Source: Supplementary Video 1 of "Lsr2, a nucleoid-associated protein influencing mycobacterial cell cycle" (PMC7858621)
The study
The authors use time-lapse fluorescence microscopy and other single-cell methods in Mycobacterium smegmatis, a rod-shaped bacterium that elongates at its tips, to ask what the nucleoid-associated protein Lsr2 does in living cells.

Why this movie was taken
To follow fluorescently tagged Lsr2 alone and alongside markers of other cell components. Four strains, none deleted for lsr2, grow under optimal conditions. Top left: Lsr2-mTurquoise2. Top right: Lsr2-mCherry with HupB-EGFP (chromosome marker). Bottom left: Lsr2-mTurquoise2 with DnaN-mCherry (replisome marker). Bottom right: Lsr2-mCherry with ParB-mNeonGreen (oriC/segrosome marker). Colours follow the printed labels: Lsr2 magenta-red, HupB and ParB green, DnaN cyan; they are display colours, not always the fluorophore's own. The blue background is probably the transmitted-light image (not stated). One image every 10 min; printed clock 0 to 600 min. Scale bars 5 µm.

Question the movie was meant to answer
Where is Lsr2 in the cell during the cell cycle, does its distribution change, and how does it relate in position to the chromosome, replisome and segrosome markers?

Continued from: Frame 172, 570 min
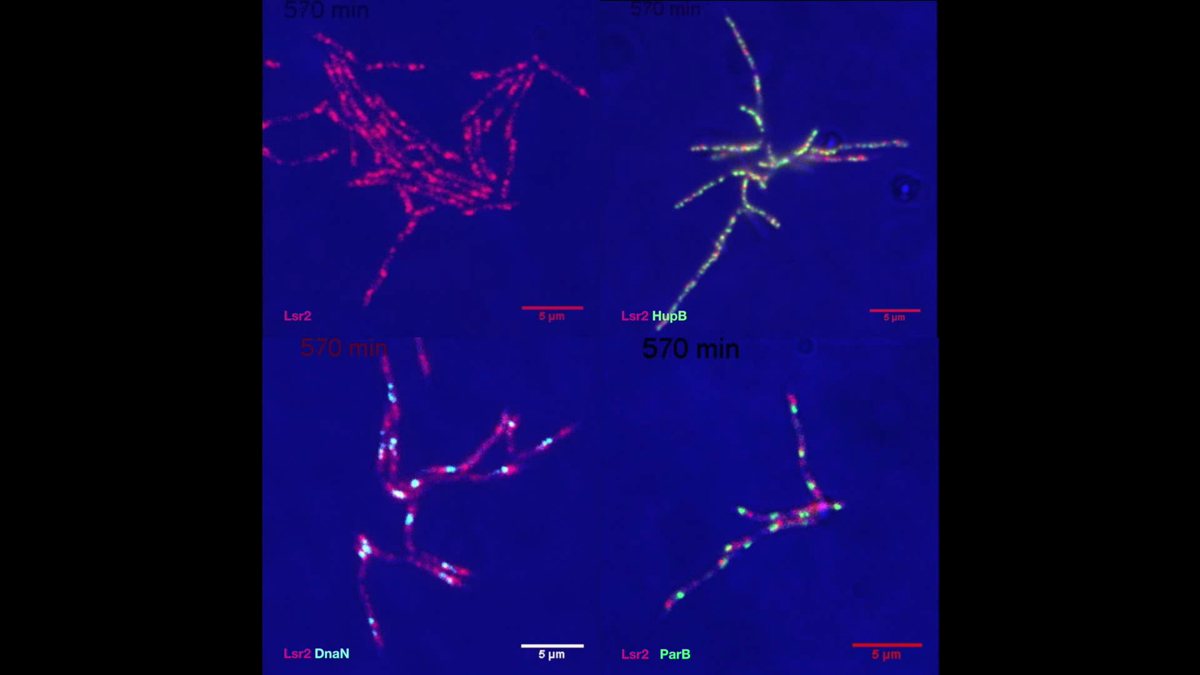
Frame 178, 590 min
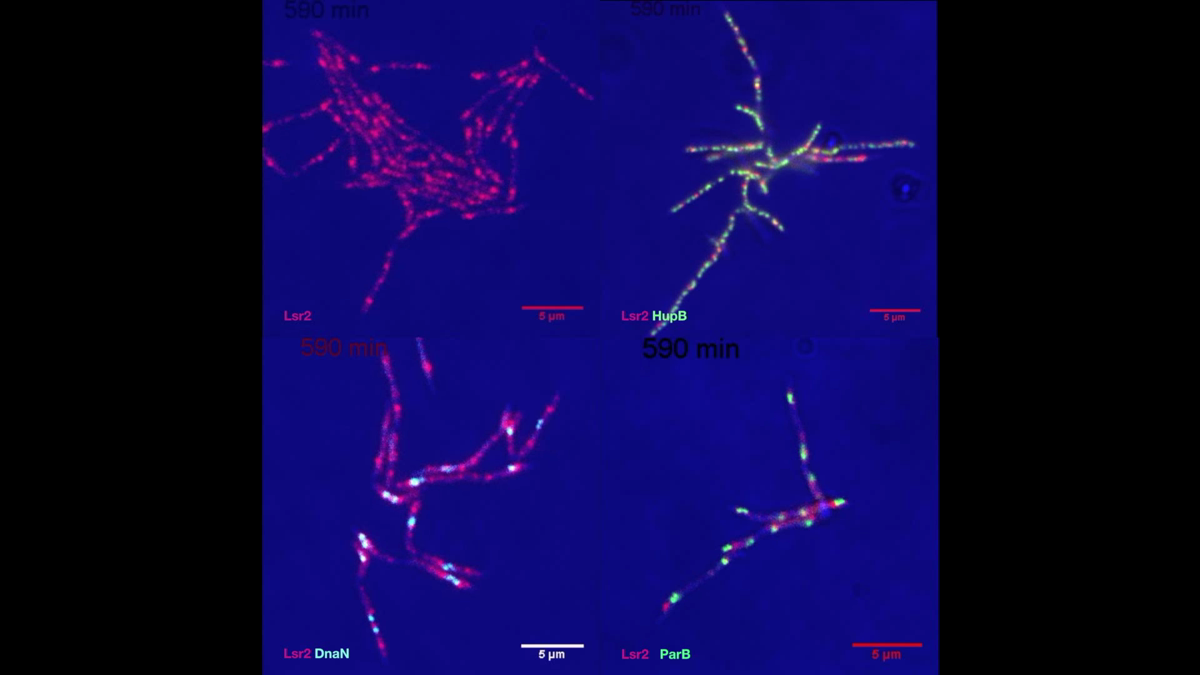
The cells in the DnaN strain start to finish their fourth replication round, roughly in the order they began it. The uppermost vertical cell loses its clamp doublet by 580 min. The two parallel cells below it hold rows of spots at 580 min and only weak, diffuse clamp at 590 min. These cells initiated near 460-480 min, so termination about 110-120 min later fits earlier rounds. Later starters still keep foci, and Lsr2 clusters remain in the fading cells, which makes focus loss less likely.

The outermost arm's outer half swings another 25-30°, carrying its two replisomes, which weaken by 590 min.

In the ParB strain, the upper terminal segrosome returns to near the tip. The lower one and the one at the right-hand tip become elongated or lobed without clearly separating, so origin duplication remains unproven.

HupB-marked tips advance about 0.5-0.7 µm, with HupB and Lsr2 following. The Lsr2-only strain blurs at 580 min and recovers its clusters, indicating focus.

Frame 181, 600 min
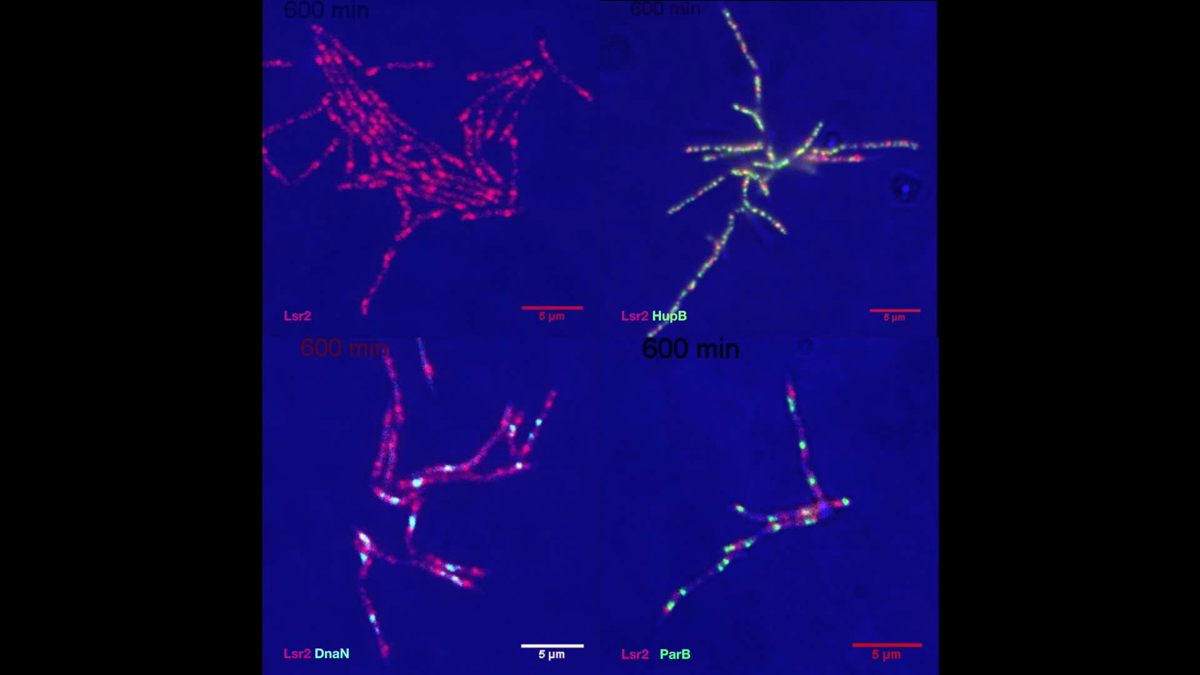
The cells in the ParB strain separate another copied origin as the movie ends. The lobed segrosome at the lower outer tip resolves into two foci about 1.3 µm apart, one poleward and one inward, with Lsr2 between them and at the tip. Origin duplication, unproven at 590 min, is now likely, and the next segrosome inward in the same arm becomes two-lobed. The right-hand tip's segrosome instead contracts to one focus, so its lobing was not a lasting split. The upper terminal one only stretches, with Lsr2 again poleward.

In the DnaN strain, the fading parallel cells stay diffuse while Lsr2 clusters remain, supporting termination. Late starters keep replisomes, and one doublet in the upper right arm widens to about 1.2 µm.

HupB-marked tips advance a few tenths of a micrometre. In the Lsr2-only strain, an outer cell's inner end slides past its neighbours.

Across the movie, Lsr2 stays clustered on the nucleoid, redistributing each cycle: near replisomes at initiation, between segrosomes as they separate, but fixed to neither.

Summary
Mycobacterial cells lengthen at their tips while copying and sorting a compact chromosome. Lsr2, which bridges AT-rich DNA, forms several uneven clusters that are rearranged throughout growth. In the DnaN strain, replisomes appear by 10 min beside the terminal Lsr2 clusters, move inward, split and re-merge, and turn diffuse near 130 min, probably at termination. Further rounds begin near 160-170 and 320-330 min, then in a staggered wave at about 460-530 min. Most last about 110-120 min, close to the 119 ± 16 min reported for another DnaN-mCherry strain (PMC6761567), but two third-round replisomes persist about 160 min. The lower half bends sharply near 240-260 min, the upper half more gradually, and further bends follow at 370-440 min. Replisomes on both sides of the bends suggest that daughters inherit chromosomes already being copied.

In the ParB strain, origins separate at 50-60 min and all four again at 250-310 min. The upper half's four origins separate a third time at 430-450 min, but the lower half's only between 470 and 600 min. Lsr2 often lies between them. HupB-marked DNA and Lsr2 fill most advancing poles together. The Lsr2-only strain grows from a V-shaped pair into a crowded microcolony and keeps discrete clusters throughout; its dim frames, such as 310 min, were focus loss.

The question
The movie answers this partly. Lsr2 lies within the HupB-marked nucleoid at nearly all stages, but in fewer, separate clusters (HupB strain, 200-600 min). Its distribution clearly changes: prominent terminal clusters at 0-40 min give way to strings along the cell. Other work describes one large Lsr2 complex that duplicates during replication (PMC8125055); the strings here are more divided than that. Lsr2 borders or overlaps new replisomes (10-40, 170, 330, 510 min) and remains when the clamp becomes diffuse (310 min). Its overlap with ParB is transient. Lsr2 often lies between separating origins (130, 260, 430, 600 min), and a segrosome leaves an Lsr2 cluster behind at 510-520 min. Without membrane or septum labels, cell-cycle stages are inferred, and the movie cannot show what Lsr2 does.

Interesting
First, sister lineages keep different schedules, and the gap can widen. The lower ParB half lags by about 50 min in the second round and by about 40 to 170 min in the third; fourth-round initiations in the DnaN strain span about 70 min. Unequal birth length or pole age could cause this. The asynchrony is fairly certain, the cause is not; track many lineages with old and new poles marked.

Second, Lsr2 between separating origins divides into clusters nearer each segrosome by 170 min. Lsr2-bridged DNA might hold sister regions together until late in segregation. The pattern recurs, but cohesion is a guess. Label AT-rich loci and compare their separation times in wild-type, lsr2-deleted and bridging-defective cells.

Third, one cell in the HupB strain departs from the rest. Its displayed Lsr2-to-HupB ratio rises from about 1 at 400 min to 2 by 540 min while other cells stay near 1, and its nucleoid tip stops advancing at about 520-560 min. The change is measured; a damaged or arrested cell, or tilting out of focus, could explain it. Look for it in many cells with a DNA dye and focal stacks.

Fourth, by 600 min the ParB strain has expanded only about fivefold in total length, against roughly 11- to 18-fold in the others, and upper-half origins wait about 180 min between splits, the lower outer ones about 300. The tag combination could slow growth, but with one microcolony per strain my confidence is low. Compare growth rates and origin-to-terminus ratios with untagged cells.

